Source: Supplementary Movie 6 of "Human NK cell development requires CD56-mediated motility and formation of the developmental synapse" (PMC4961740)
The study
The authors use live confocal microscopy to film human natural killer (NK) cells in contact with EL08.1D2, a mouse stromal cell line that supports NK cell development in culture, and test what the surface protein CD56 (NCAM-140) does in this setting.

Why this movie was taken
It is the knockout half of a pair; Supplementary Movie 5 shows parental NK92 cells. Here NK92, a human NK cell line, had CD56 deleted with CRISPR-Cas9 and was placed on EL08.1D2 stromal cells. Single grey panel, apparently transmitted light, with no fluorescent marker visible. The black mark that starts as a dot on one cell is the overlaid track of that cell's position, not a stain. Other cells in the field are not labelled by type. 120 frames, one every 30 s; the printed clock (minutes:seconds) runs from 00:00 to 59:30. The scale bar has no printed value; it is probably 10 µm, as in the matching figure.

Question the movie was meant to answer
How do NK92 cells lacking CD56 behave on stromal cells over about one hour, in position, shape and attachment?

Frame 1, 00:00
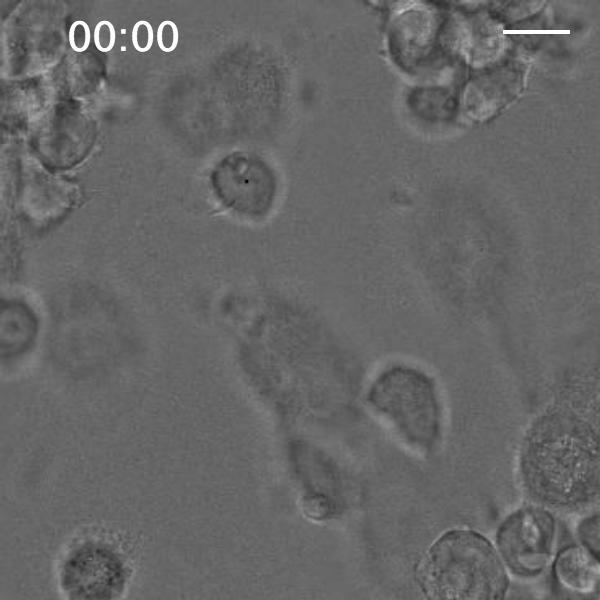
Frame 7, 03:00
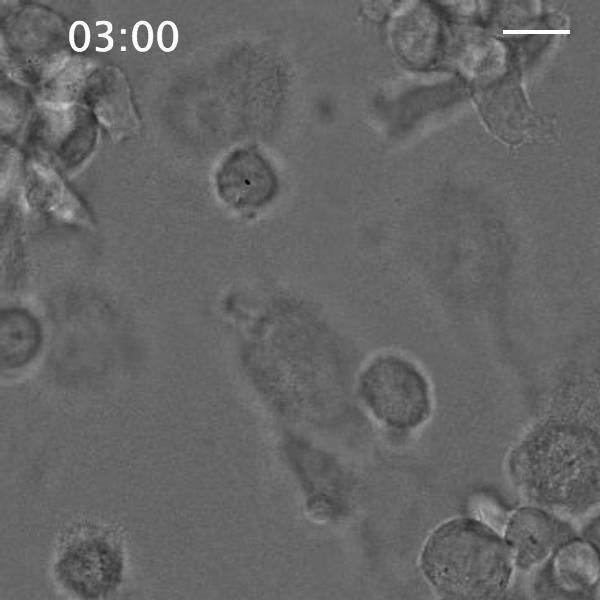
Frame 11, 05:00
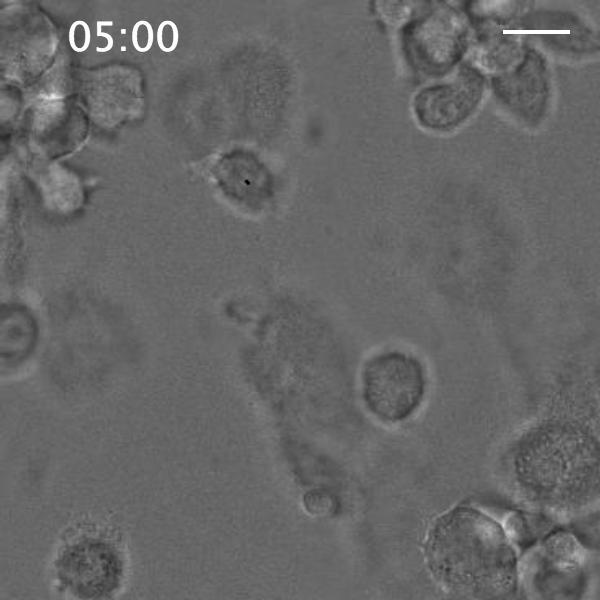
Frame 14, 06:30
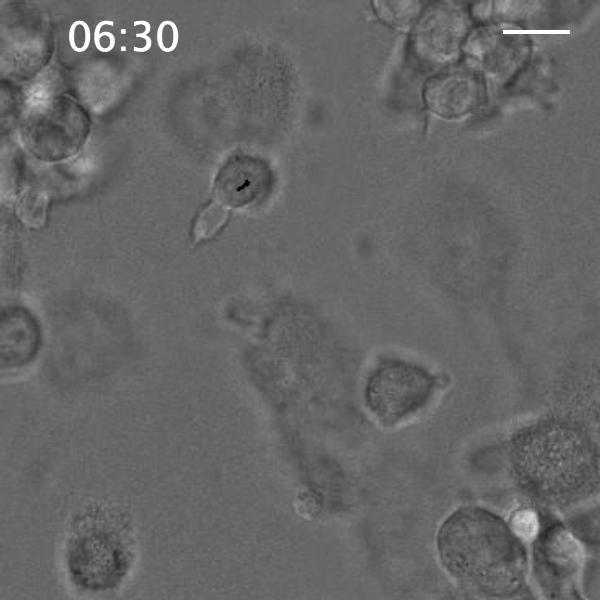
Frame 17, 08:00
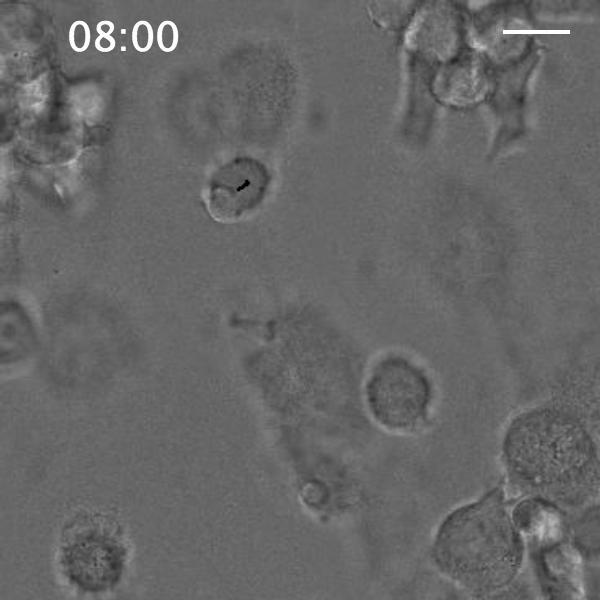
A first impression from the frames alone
Protrusions mostly avoid the flank beside one faint body, as if the cell pivots on a fixed contact there. Seen in frames: the cell stays at the lower border of the same out-of-focus, probably stromal body for the whole hour. Its large processes go left or down-left (05:00, 06:30), down (16:30, 27:00, 40:30), right (22:00, 34:00) and down-right (23:30, 54:00); in the sampled frames none extends far into the faint body, though small ruffles appear near that side at 18:30–20:00. After the axes of 34:00 and 40:30 the cell becomes compact again beside the same border. Inference: a persistent contact there could tether the cell and locally suppress protrusion, so the phenotype might be failed release rather than failed polarity. Protrusions going over the body could also be missed in one focal plane.

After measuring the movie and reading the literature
Arrested cell's large processes mostly avoid one side
For an hour one CD56-less NK cell stayed beside a blurred, probably stromal, cell and sent its long processes mostly away from it, but the edge facing that cell moved back and forth and was not a fixed pivot.

Two tests came out against the claim and the decisive ones cannot be run here. The body-facing edge is not a fixed pivot, and the directional gap is not secure beyond chance in this single cell. Contact imaging and laser cutting would be needed for the cause.

What is seen: one NK92 cell lacking CD56 stays for an hour beside a blurred, probably stromal, body (centre SD 10 x 6 px). It is not inert, extending and withdrawing about six to nine large processes, depending on how they are grouped. Reach beyond 55 px occurs in 3 of 120 frames toward the body, against 23 to the right and 22 downward; at 90-130° it is 0 of 120. Seven of nine real processes rotated into that sector were recovered, so blur is not the reason. But the left flank, mostly free, is also quiet (9 of 120), one process began on the body-facing edge and swung right, and grouping episodes automatically gives p = 0.10-0.32 where hand grouping gave 0.03.

The proposed mechanism does not follow. If the cell pivoted on a fixed contact at that edge, the edge should stay while the cell stretches. A kymograph shows it moving from about 32 px to 17-26 px in several extensions and then returning. It did not move in all of them, and over all frames it was still the least variable mask edge, so an elastic or out-of-plane tether is not excluded. Adhesion under the cell's centre fits somewhat better but was not imaged.

Comparison: in Movie 4 a CD56bright cell swings about a CD56-rich anchor, plotted as almost 360° of rotation in Fig. 2c. In Movie 5 the arrested parental NK92 cell pointed to the side of a faint stromal body in 68 of 76 frames (rough measure), the reverse of a gap. Movies 3 and 8 were no test, and the second cell here made almost no large process.

The paper reports that knockout cells adhere but travel less and keep CD11a, CD2 and CD18; I found no protrusion directions. The nearest paper opened, PMC13564093, describes CD34+ progenitors on the same stroma anchored for over an hour while still protruding. What is left as new is a weak directional bias in one cell.

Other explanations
1. Elastic or out-of-plane contact with the body that also suppresses protrusion on that side (the first reader's idea, weakened). For: 0/120 frames with long reach at 90-130°, control passed by 7/9, body-facing edge the least variable over all frames, return to the same border. Against: edge withdraws 10-15 px in several episodes, the quiet arc exceeds the body, one process began on that edge. About 12%.

2. Chance clustering of few episodes. For: n = 6-9, one cell, p 0.10-0.32 with automatic grouping. Against: Rayleigh p = 0.02 and gap p = 0.03 with hand grouping, post hoc. About 20% as the sole cause of the bias.

3. Steric barrier or focal effect: processes deflect round the body or leave the plane. For: the frame 37-40 process slides right along the border. Untested. About 7% as a separate cause of the whole pattern.

4. Detection artefact from the blurred body: <2%. 5. Drift or replayed frames: excluded.

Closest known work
Nearest: PMC13564093 (opened by passages): CD34+ progenitors on EL08.1D2 stay anchored to individual stromal cells for over an hour with ongoing protrusive activity and little translocation; the phenotype is reduced by CXCR4 blockade. Same: held in place while protruding, same stroma. Differs: cell type, no CD56 loss, no protrusion angles in the passages read. Left as new: only a directional bias in one CD56-KO cell, statistically insecure.

PMC4961740 (source, opened): arrest and retained adhesion of CD56-KO NK92; CD56bright cells pivot almost 360° on a tether. Does not report the gap or a knockout pivot in what I read.

PMC7358009 (opened by passages): CD56-KO NK92 conjugate with targets but do not polarize the MTOC. Differs: lytic synapse, no stromal result in the passages read.

PMC2927909 and PMC7862658 (search openings only, a check, not opened): protrusions collapse or are inhibited at cell contacts. Similar in kind to the proposed suppression; different cells.

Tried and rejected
Texture segmentation misses translucent processes (frames 45, 69), so direction was measured from background-subtracted change. A low threshold gave false reach inside the noisy body (noise 2.6 vs 1.6) and was replaced by a higher one with a rotation control. Hand-bounded episodes (p=0.03) did not hold up with automatic grouping (p=0.10-0.32). An anchor-versus-body measure in Movie 4 was too sparse (body found in 19 of 60 frames), so Movie 4 was judged by eye and Fig. 2c. The Movie 5 tip measure is rough because the drawn track overlaps the cell. The mask edge estimate was repeated with an intensity kymograph. Literature searches returned no paper recognisable from its title and opening as measuring this.

